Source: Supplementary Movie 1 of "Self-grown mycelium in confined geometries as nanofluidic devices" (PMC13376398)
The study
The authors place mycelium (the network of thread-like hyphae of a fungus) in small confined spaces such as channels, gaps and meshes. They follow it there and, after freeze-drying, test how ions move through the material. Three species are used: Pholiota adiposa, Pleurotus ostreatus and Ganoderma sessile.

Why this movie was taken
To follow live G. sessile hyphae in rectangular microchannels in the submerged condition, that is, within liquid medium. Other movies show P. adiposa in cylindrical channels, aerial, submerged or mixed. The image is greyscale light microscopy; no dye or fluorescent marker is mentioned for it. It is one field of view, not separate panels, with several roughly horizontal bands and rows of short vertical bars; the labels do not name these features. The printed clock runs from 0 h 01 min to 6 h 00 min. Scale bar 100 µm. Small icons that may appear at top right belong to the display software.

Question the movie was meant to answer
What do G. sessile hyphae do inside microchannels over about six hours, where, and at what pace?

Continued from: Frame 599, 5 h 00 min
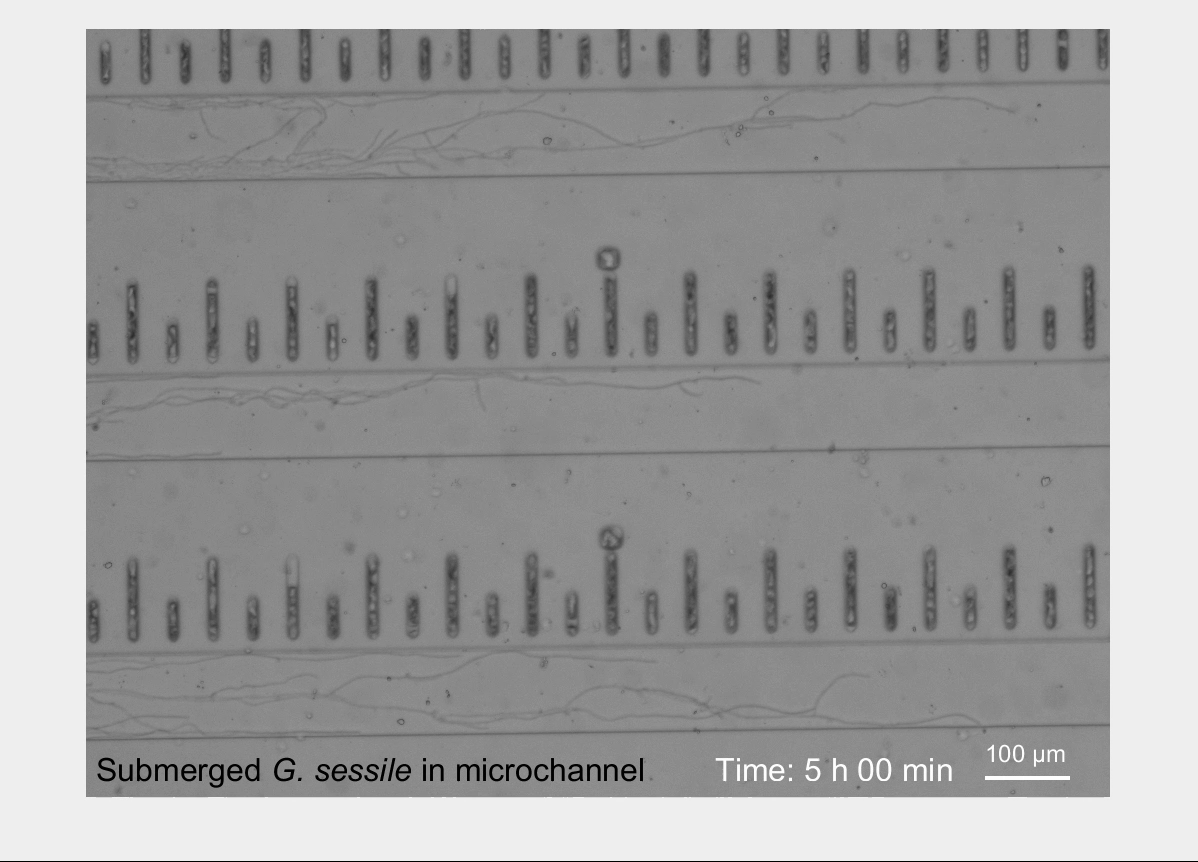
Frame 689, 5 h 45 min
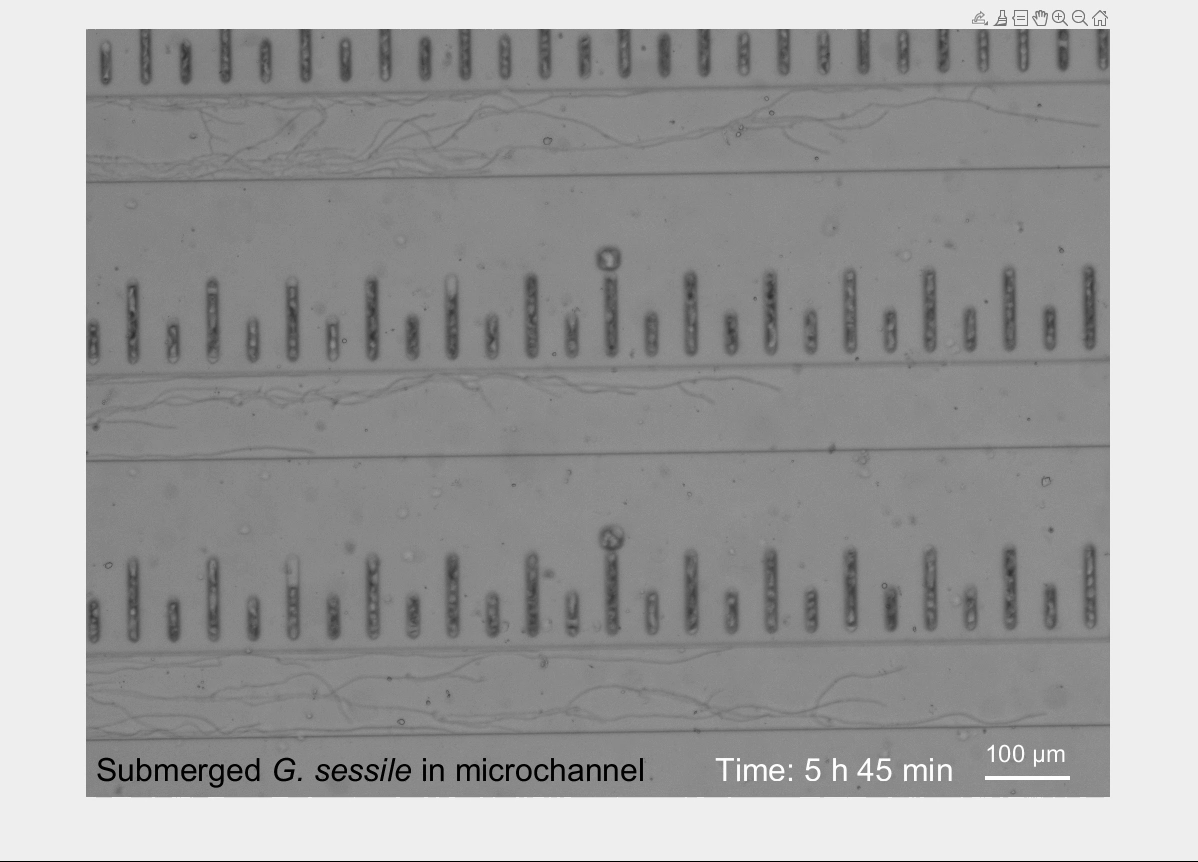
The mycelium keeps exploring, but its apices diverge: some stop while others elongate. The middle leader adds only about 25 µm, then stalls again in open liquid around 5 h 23 min. The lower leader leaves its wall and gains roughly 70 µm at about 2.4 µm/min, then almost stops near 5 h 30 min. Its side branch gains about 40 µm and also nearly stops at about 5 h 25-5 h 30 min. The overtaking hypha crosses that branch near its base at about 5 h 03 min and grows on some 80 µm beside it, slowing after 5 h 25.

A chamber-wide shortage is unlikely, because the upper leader still advances about 95 µm, a hypha in the lower channel gains roughly 90 µm to return to the opposite wall, and a middle-channel hypha along the far wall adds about 110 µm. Local causes are more plausible, such as disrupted vesicle delivery at the apex or competition among neighbouring branches.

Infilling continues meanwhile. The upper strand sends a new branch about 70 µm toward the wall its entry strand follows, the leader sends another to the opposite wall, and the threads near the entry grow denser. Another hypha lengthens into the middle channel. Fusion still cannot be resolved.

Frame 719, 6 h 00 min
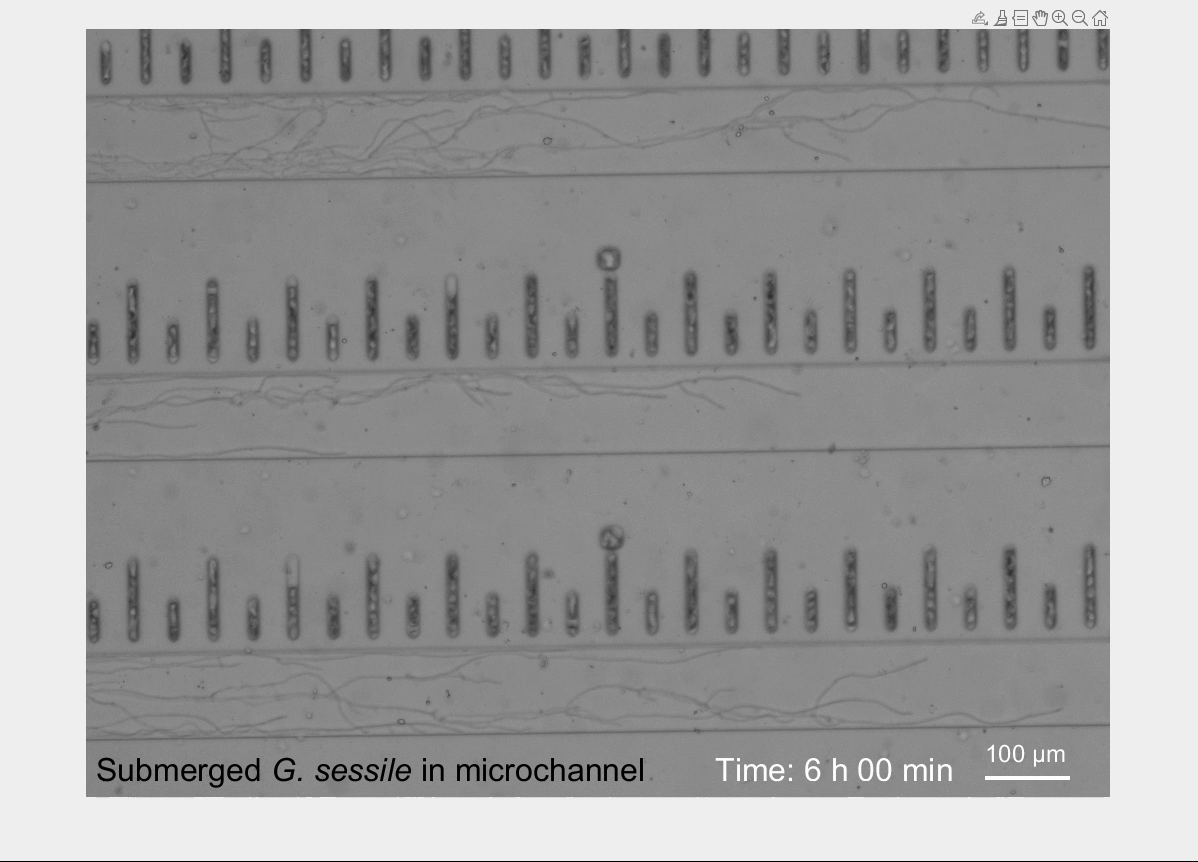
The paused apices start growing again, which supports local, reversible faults at the tip over lasting damage or a shortage in the liquid. In 15 minutes the middle leader gains about 25 µm after its second stall. The lower leader adds about 20 µm, and its side branch about 30 µm at roughly 2 µm/min. Probably vesicle delivery and wall-building at these apices recover, but neither is visible here. Recovery is not universal: the first lower leader, stalled since about 1 h 27 min, shows no resumed growth.

The upper leader grows out of view. Behind it, a branch rejoins its older stretch and runs alongside, and the fork arm leaves its wall and bends back to touch the same stretch by 6 h, possible fusion sites. The new branch toward the other wall adds about 25-30 µm, and a wall-hugging thread nearer the entry lengthens by about 40 µm. The middle far-wall hypha keeps about 2.4 µm/min, so infilling continues.

Over six hours each channel's front moved roughly 800 µm, averaging about 2.2-2.3 µm/min despite pauses and a change of leader. The mycelium thus explores steadily while some tips stop and restart. Walls redirect hyphae without reliably holding them, and branches and followers thicken the older regions. The many crossings could become a fused network, but fusion is never resolved.

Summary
*Ganoderma sessile* fills the liquid-filled channels by lengthening hyphae at their tips, then branching and sending followers behind the front. In filamentous fungi generally, vesicles supply membrane and wall-building enzymes to the tip while turgor stretches the new wall.

At 0 h 01 min a few sparse threads extend into the three channels from the same side. Until about 1 h 25 min simple exploration dominates, mostly at 2-3 µm/min, with followers and short branches starting in the upper channel. The first lower leader stops at about 1 h 27 min; a branch buds just behind it near 1 h 40 and takes over. From about 2 h, branches and followers increasingly occupy the older regions. One of them buds farther back on the stalled lower hypha, grows along it and overtakes the stalled tip near 3 h 10 min. The middle leader stalls around 4 h 00 min and 5 h 23 min, regrowing each time. The new lower leader bends along a wall, leaves it, nearly stops near 5 h 30 min and then resumes.

By 6 h 00 min the upper leader has left the view, and growth is densest near the entry. Many hyphae cross or run together, but fusion is never resolved.

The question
Submerged *G. sessile* hyphae extend along the channels, then branch and fill space behind the front. The middle and lower fronts advance about 780 and 820 µm in six hours, averaging 2.2-2.3 µm/min; the upper advances at least 775 µm. Active tips often reach 2.5-3 µm/min between pauses. Infilling is strongest near the entry. The upper channel leads at first, the lower channel is about as full by 5 to 6 h, and the middle one stays sparsest.

The movie answers what, where and how fast clearly for visible growth: compare 0 h 01, 1 h 15, 3 h 30, 5 h 00 and 6 h 00 min. It answers only partly how walls steer hyphae and whether a fused network forms, because depth and cytoplasmic continuity cannot be seen.

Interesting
1. Individual tips stall in open liquid while neighbours keep growing. The middle leader restarts twice and the later lower leader once, but the first lower leader shows no resumed growth. This could mean local failure of vesicle supply or tip polarity that some apices can reverse. The stalls are clear; the cause is a guess. Labelling apical vesicles with FM4-64 and imaging calcium would test whether the vesicle cluster or calcium signal fades before a stall, and which tips recover it.

2. About 12 minutes after the first lower leader stops, a branch buds behind its tip and takes over; about 20 minutes after that, another buds roughly 170 µm back and later passes the stalled tip. A stall may release branching, or apices may compete for shared supply. The order is clear; causality is uncertain. Laser-stopping one tip and tracking branch timing and neighbouring tip speeds, against sham-treated tips, would test this.

3. Followers run closely along older hyphae, especially in the upper and middle channels, and several tips that meet another hypha pass it or track along it. They could be following surface or chemical cues, or be crowded by a narrow entry. The association is clear, attraction only moderately likely. Wider entries, flow to wash away diffusible cues and killed guide hyphae would separate these; photobleaching a cytoplasmic marker across contacts would test fusion.

